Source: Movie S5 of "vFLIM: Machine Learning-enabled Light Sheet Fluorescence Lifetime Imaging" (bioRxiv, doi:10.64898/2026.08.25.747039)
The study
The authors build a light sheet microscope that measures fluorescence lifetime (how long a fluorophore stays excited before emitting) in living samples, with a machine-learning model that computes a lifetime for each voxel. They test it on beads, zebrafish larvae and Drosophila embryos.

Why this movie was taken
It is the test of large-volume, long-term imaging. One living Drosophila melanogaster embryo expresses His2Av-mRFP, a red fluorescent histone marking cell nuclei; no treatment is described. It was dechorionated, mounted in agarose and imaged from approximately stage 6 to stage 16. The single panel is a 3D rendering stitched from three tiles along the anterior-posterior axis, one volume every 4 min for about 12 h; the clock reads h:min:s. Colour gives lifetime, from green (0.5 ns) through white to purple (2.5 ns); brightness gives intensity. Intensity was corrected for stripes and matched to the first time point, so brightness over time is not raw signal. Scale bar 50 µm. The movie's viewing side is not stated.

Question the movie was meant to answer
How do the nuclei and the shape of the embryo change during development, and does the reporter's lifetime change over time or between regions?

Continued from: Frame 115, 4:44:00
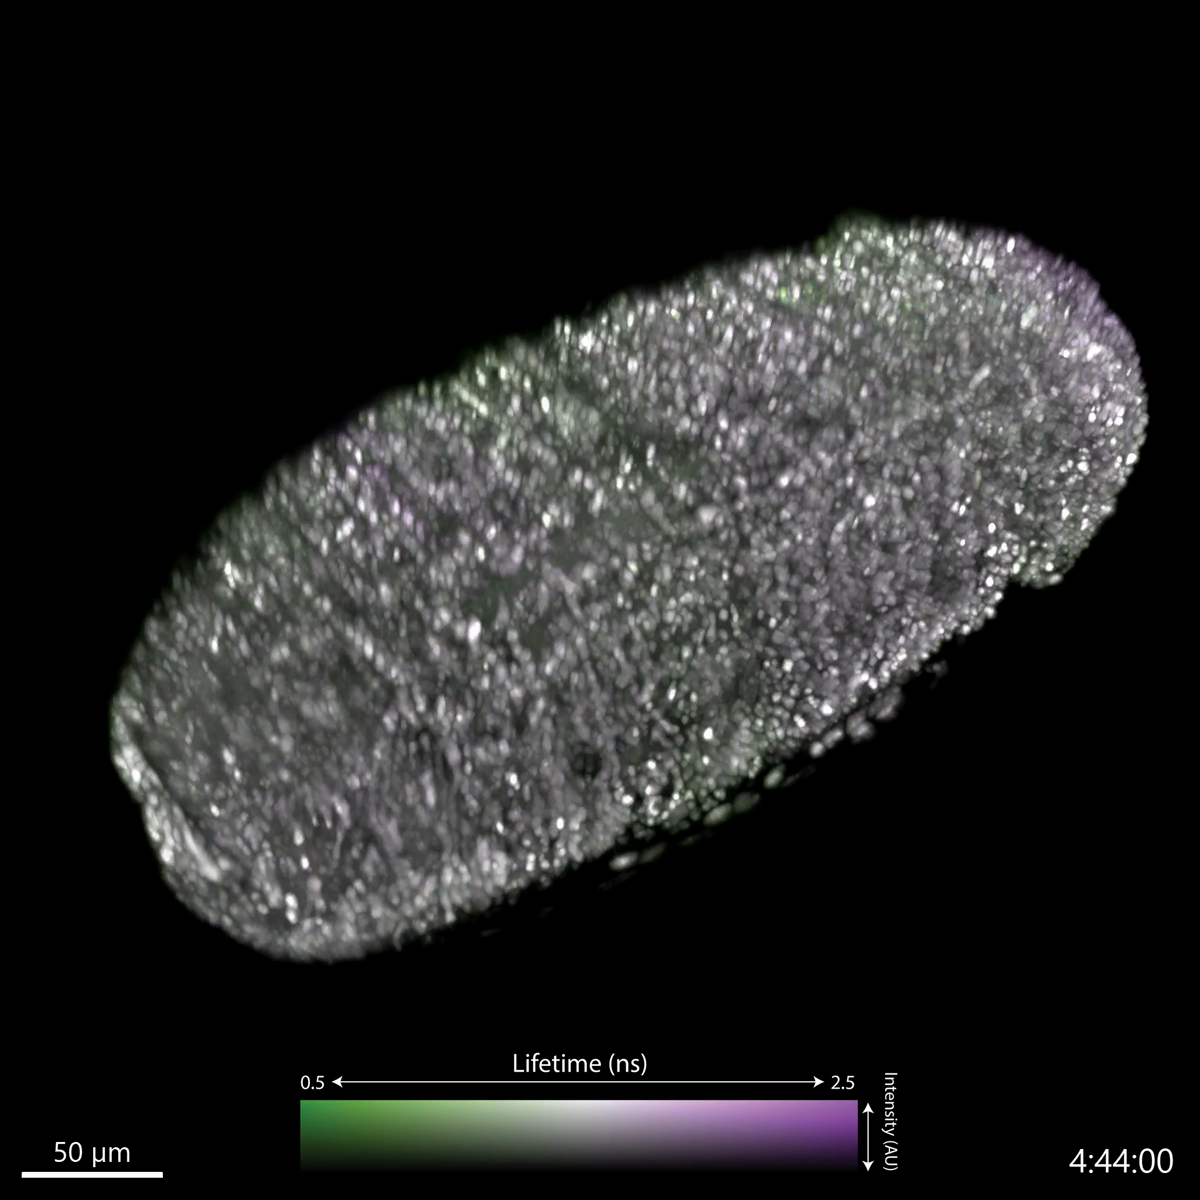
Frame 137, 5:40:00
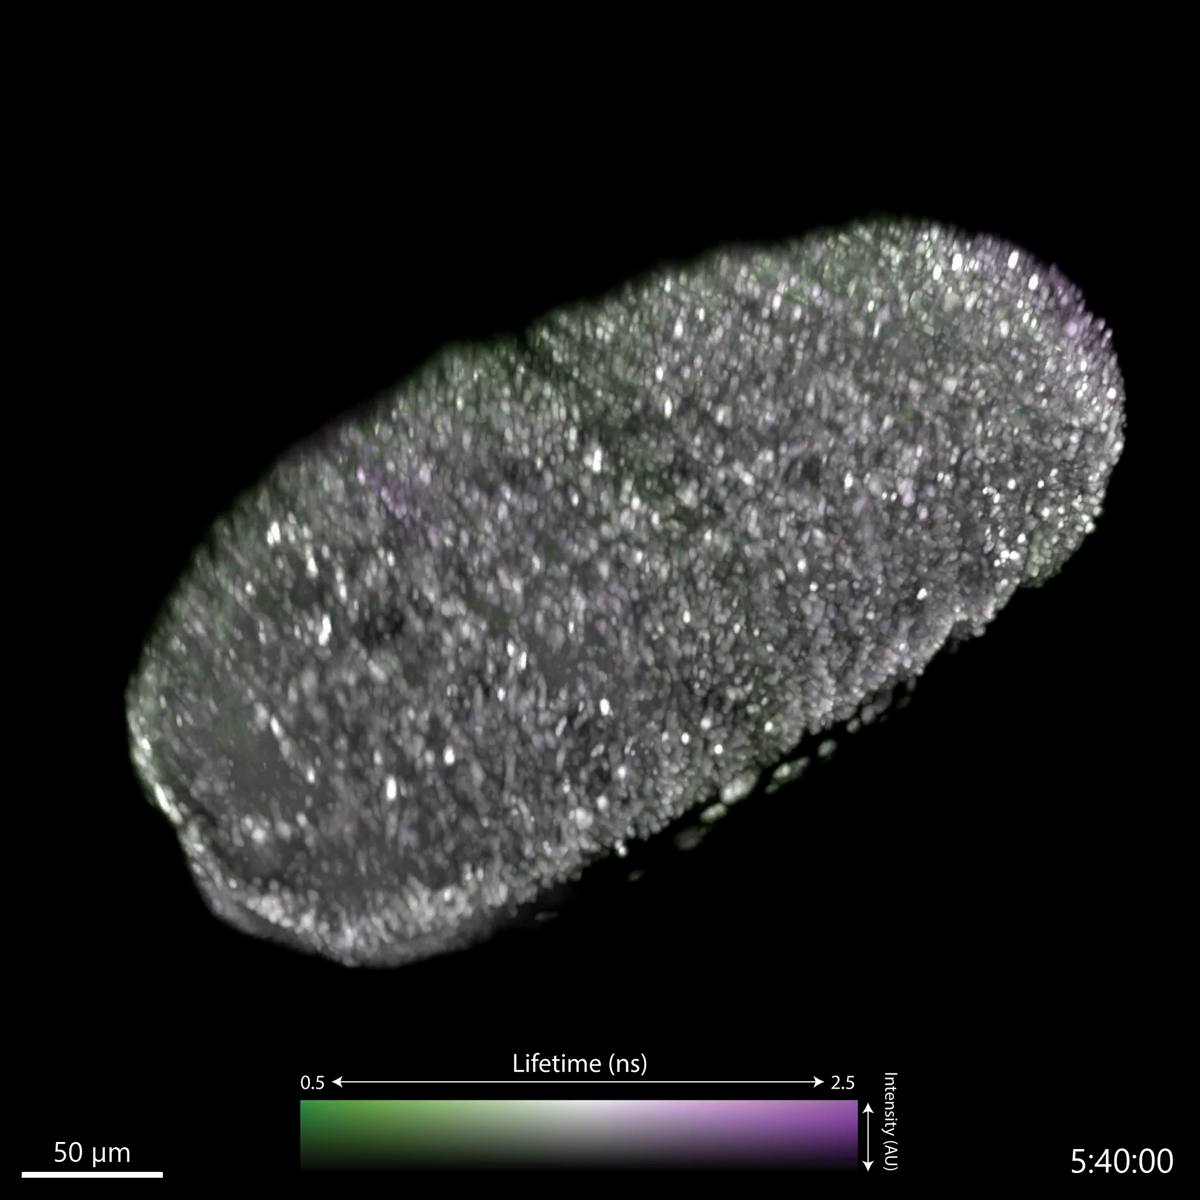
The embryo is beginning to pull its trunk tissue away from the notched pole, probably the start of germband retraction. From about 5:00 the nuclei in the notched half creep toward the opposite pole at roughly 0.4 µm/min, quickening to more than 1.5 µm/min by 5:36, nearly 30 µm in all, while the opposite pole scarcely moves. The direction reverses the flow of the first hour. The notched end of the outline itself retreats by about 10 µm, so the tissue slides more than the embryo shifts.

A nucleus-poor area spreads at that pole after about 5:20, and by 5:40 the dense band of nuclei sits inside the outline, with dim tissue beyond it. The departing epithelium may be exposing weakly labelled flat cells or yolk.

The round opening highlighted at 4:44 fades by about 5:12, while a gap in the notched half persists from 5:12 to 5:40. Pits may be closing and forming in different places, but the tracheal identification is now weaker. Near the opposite pole the step in the outline becomes shallower and a second indentation appears beside it, perhaps early segmental lobes.

Sparse bright nuclei change position throughout, including a close pair at 5:28 that fits late mitosis. Lifetime stays mostly mid-scale, with the longer-lifetime opposite pole retained.

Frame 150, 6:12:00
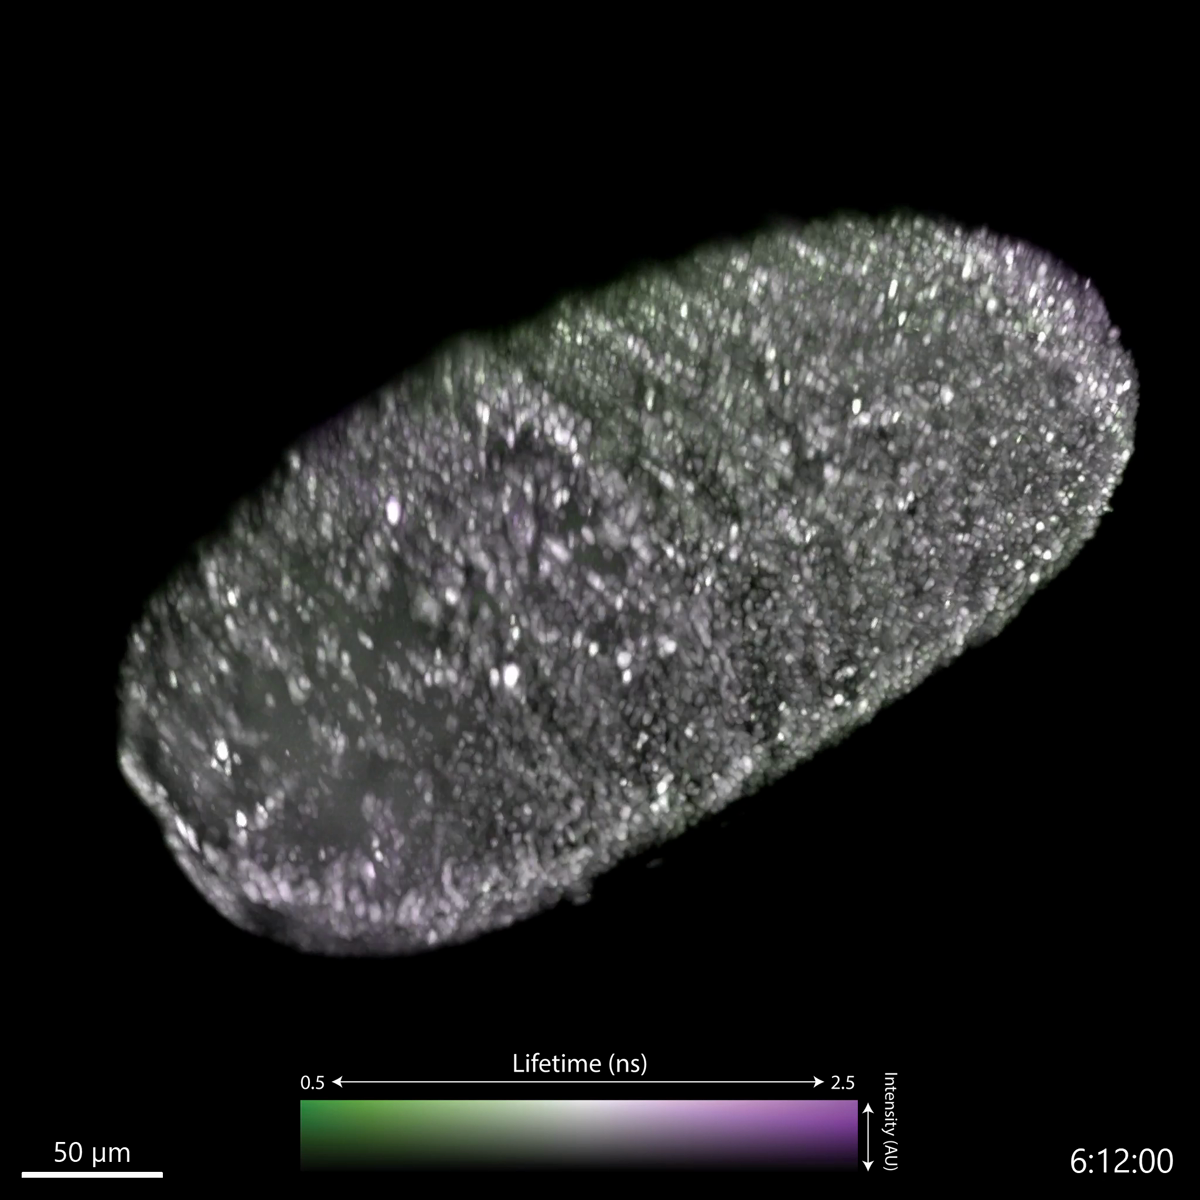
The embryo is retracting its germband. The trunk now travels as a coherent sheet away from the notched pole, at about 2 µm/min until 6:00 and then near 4 µm/min, covering 80 to 90 µm in this interval, while nuclei at the opposite pole move less than 0.5 µm/min. Tissue is therefore being compressed toward that pole, which local infolding or a simple drift of the embryo would not do.

Behind the moving sheet a broad nucleus-poor domain opens and spreads toward mid-trunk, leaving sparse, elongated nuclei over dim haze by 6:12, with small nuclei densely packed on its trunk side. In other embryos retraction uncovers flattened amnioserosa over yolk, on the dorsal side and behind the head. That would make the notched pole anterior, yet the first hour's flow suggested it is posterior and that this face is ventral, so the poles stay unassigned.

The large nuclei beyond the lower flank dwindle after about 5:48 and are nearly gone by 6:12, so those presumed amnioserosa cells were displaced, covered or lost. Near the opposite pole the indentations smooth out, weakening the suggestion of early lobes.

The rim of the notched pole shifts toward longer lifetime from about 6:00; tissue depth or a changing haze contribution could explain this without altered chromatin.

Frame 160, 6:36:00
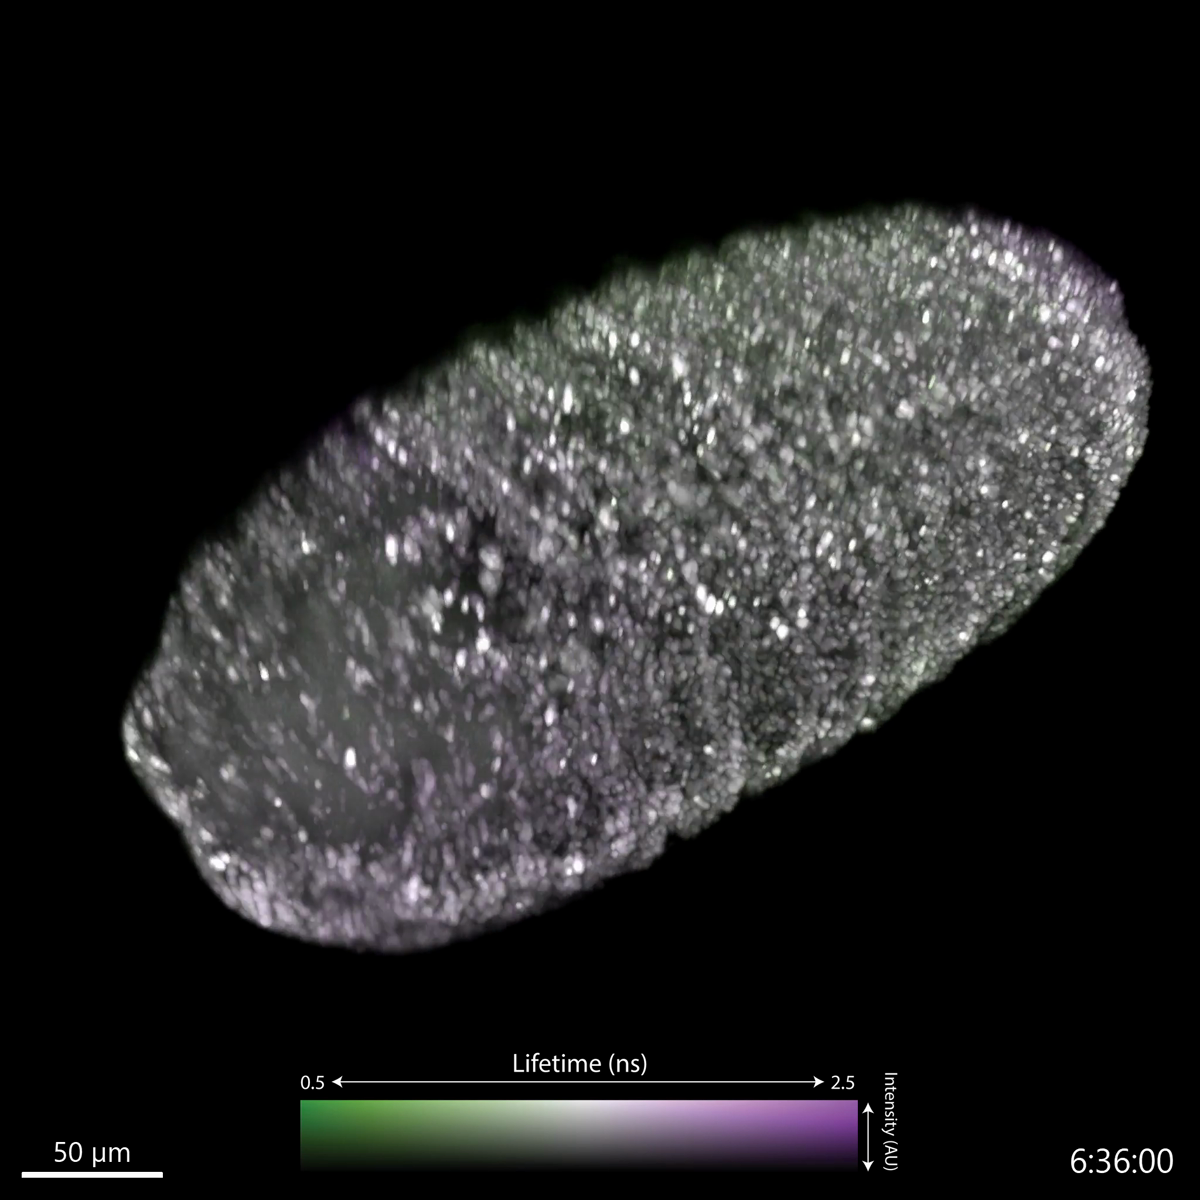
Germband retraction is at its fastest. The trunk surface in the notched half moves away from that pole at nearly 4 µm/min throughout these 24 minutes, mid-trunk at about 2.5 to 3 µm/min, and the opposite pole at less than 0.5 µm/min, while the outline barely changes. A raised fold on the lower flank goes the same way more slowly, by roughly 40 µm. The speed falls off along the axis, so the germband is shortening as it moves; a rigid roll of the embryo would not give that gradient.

Groups of bright nuclei over the thin domain and mid-trunk shift at about 3 to 4 µm/min, the same speed as the cells around them. They are therefore probably carried by the sheet, and no separate migration of hemocytes is needed to explain them.

The ectoderm is also segmenting more clearly: creases cross the lower flank by 6:16 to 6:28, and notches indent its edge by 6:36, as the opposite edge becomes scalloped. In other embryos, segment boundaries sharpen as the germband shortens.

Lifetimes lengthen in the notched half, in the haze as well as in nuclei, but hardly change near the opposite pole. The shift is regional and could come from the different tissue now uncovered or from depth.

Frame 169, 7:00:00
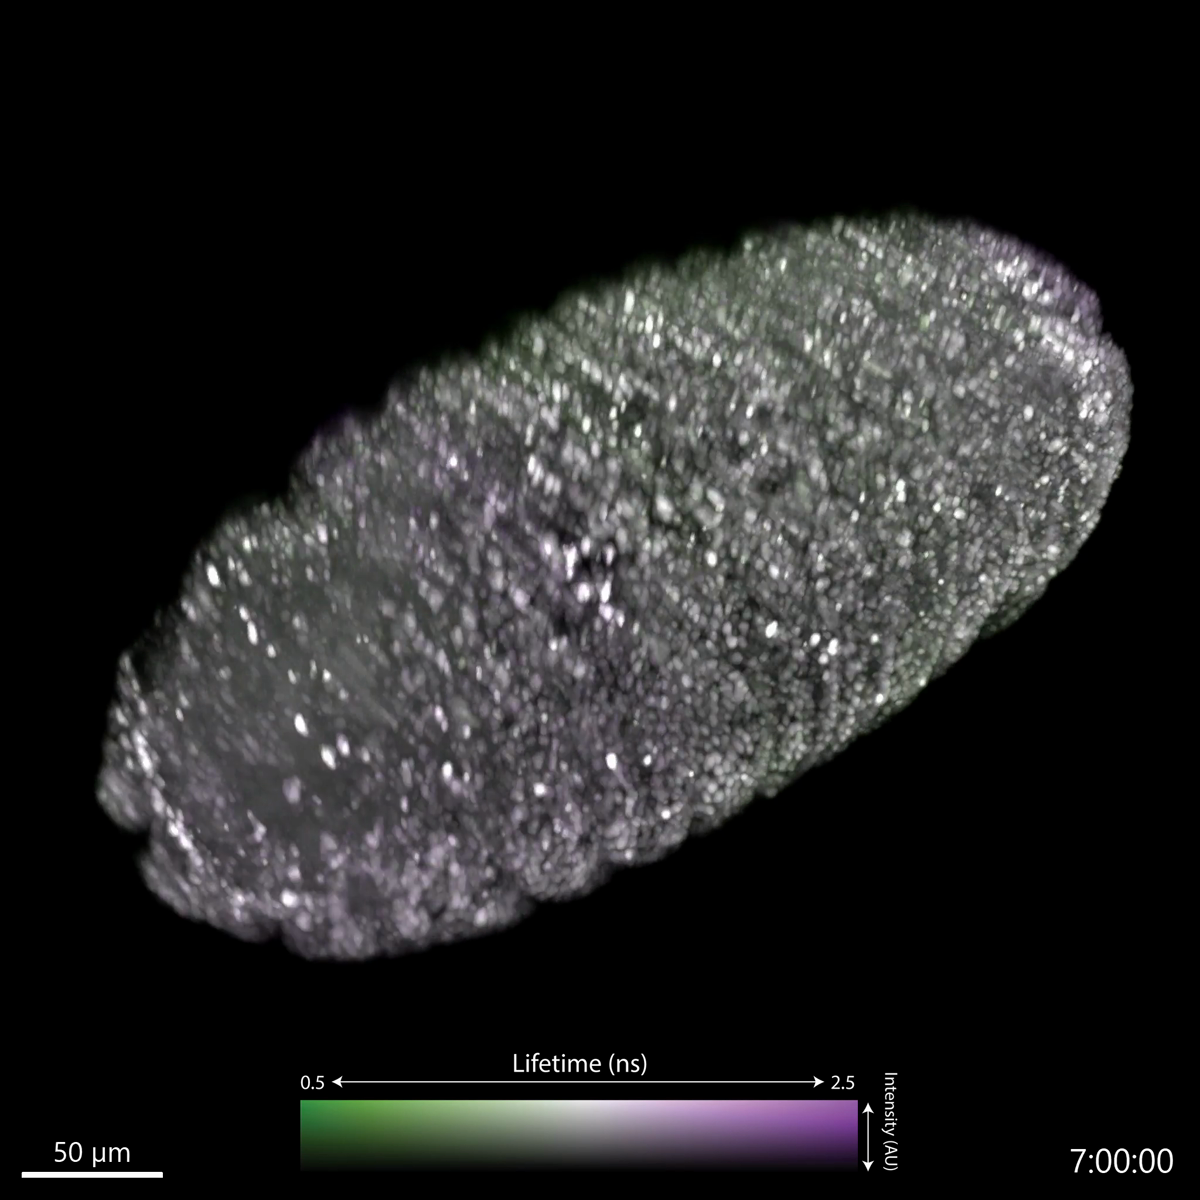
Germband retraction is ending. The trunk tissue in the notched half still moves away from that pole at about 3.4 µm/min until 6:48, then slows to 2 µm/min and comes almost to rest by 7:00; mid-trunk stops first. A nucleus-poor gap ringed by bright nuclei travels roughly 40 µm toward mid-trunk before slowing with the rest. This fits late stage 12.

As the movement fades, the notched pole, which had drawn in, pushes outward by about 13 µm between 6:48 and 7:00, and new clefts split it. The coincidence suggests the two are linked, perhaps because tissue swings into the space at that end. If this pole is anterior, the clefts could separate gnathal lobes; if posterior, terminal segments. The nuclei do not decide between them.

Segmentation spreads: indentations now divide both flanks into lobes, some about 30 to 50 µm apart, as segmental furrows deepen in other embryos while the germband shortens.

A cluster of bright nuclei moves from the polar rim into the thin domain after 6:44, at nearly 3 µm/min. The cluster keeps its arrangement, so the nuclei are probably carried together, and spreading hemocytes are a weaker alternative.

Longer lifetimes extend through the tissue between thin domain and mid-trunk; elsewhere the regional pattern holds.

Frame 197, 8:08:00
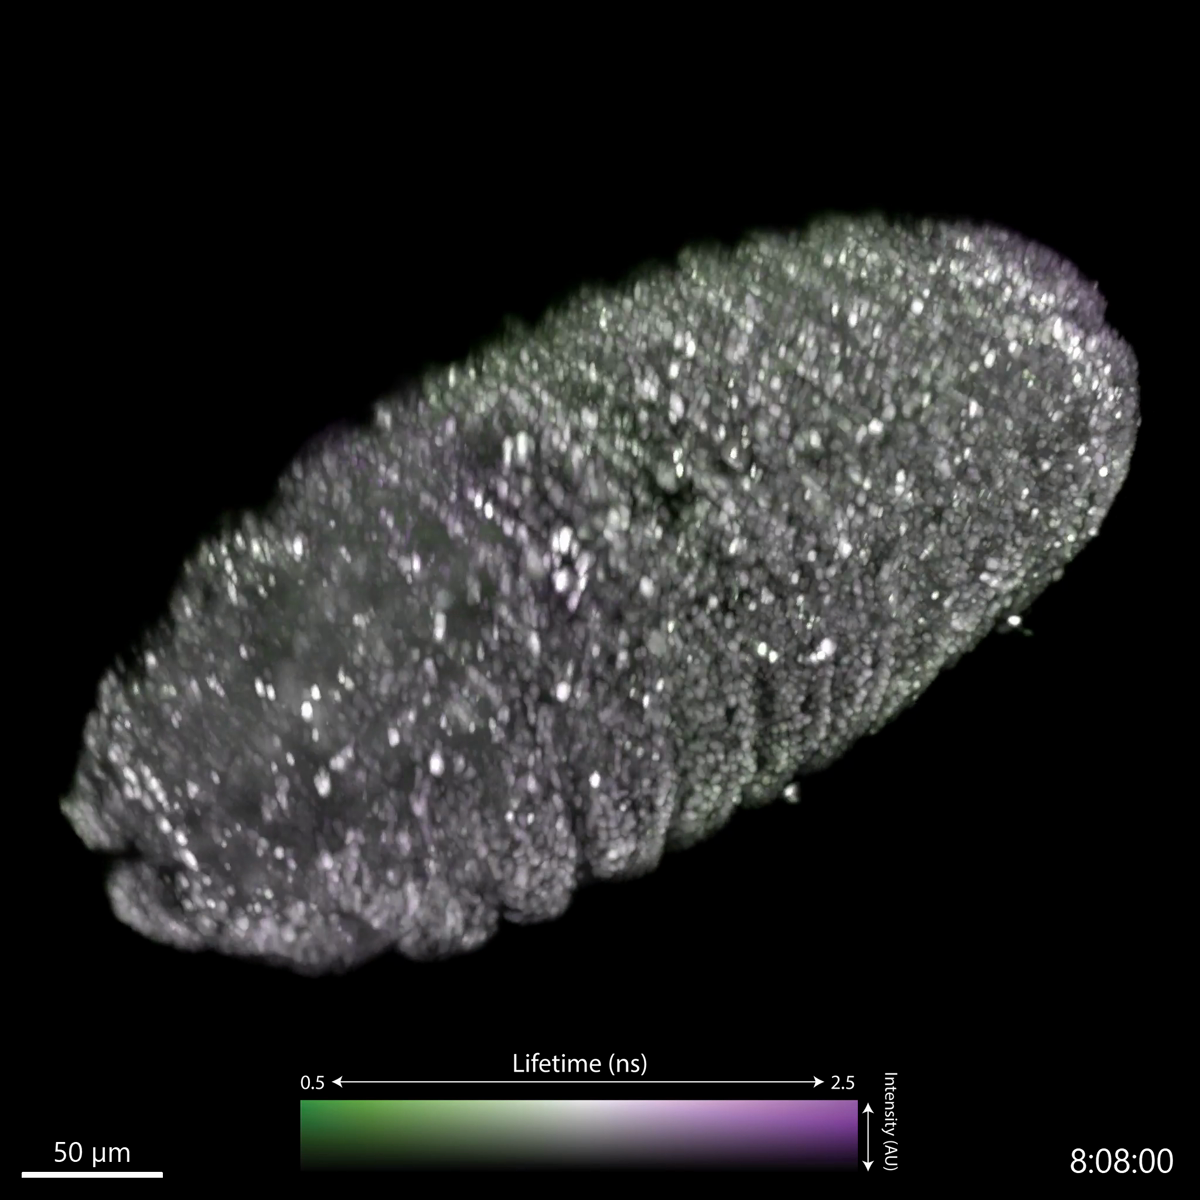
The embryo has finished the main germband retraction, around stage 12 to 13, and is now deepening its segment boundaries. Trunk tissue stays almost still for these 68 minutes, and the mid-trunk cluster of bright nuclei, carried along until 7:00, stays within about 10 µm of its position. The lower-flank clefts deepen progressively, most clearly after about 7:30, into rounded lobes mostly about 30 µm apart, with creases running up into the trunk. In other embryos, Hedgehog signalling drives these segmental folds from stage 12, probably through myosin-dependent apical constriction, and Wingless inhibits folding on the other side of the engrailed cells (PMC5964650).

The notched pole protrudes roughly another 12 µm by 7:12 and then holds, and its cleft separates two lobes. Gnathal and head lobes would look like this, but so could terminal segments. Elongated nuclei crowd the thin domain around 7:12 to 7:20, then thin out over haze, still fitting flat cells such as amnioserosa over yolk.

Bright bodies detach from the lower flank, one from about 7:32, possibly dying cells shed from the epidermis.

The longer-lifetime tissue beside the thin domain drifts back toward mid-scale, while the opposite pole stays longer.

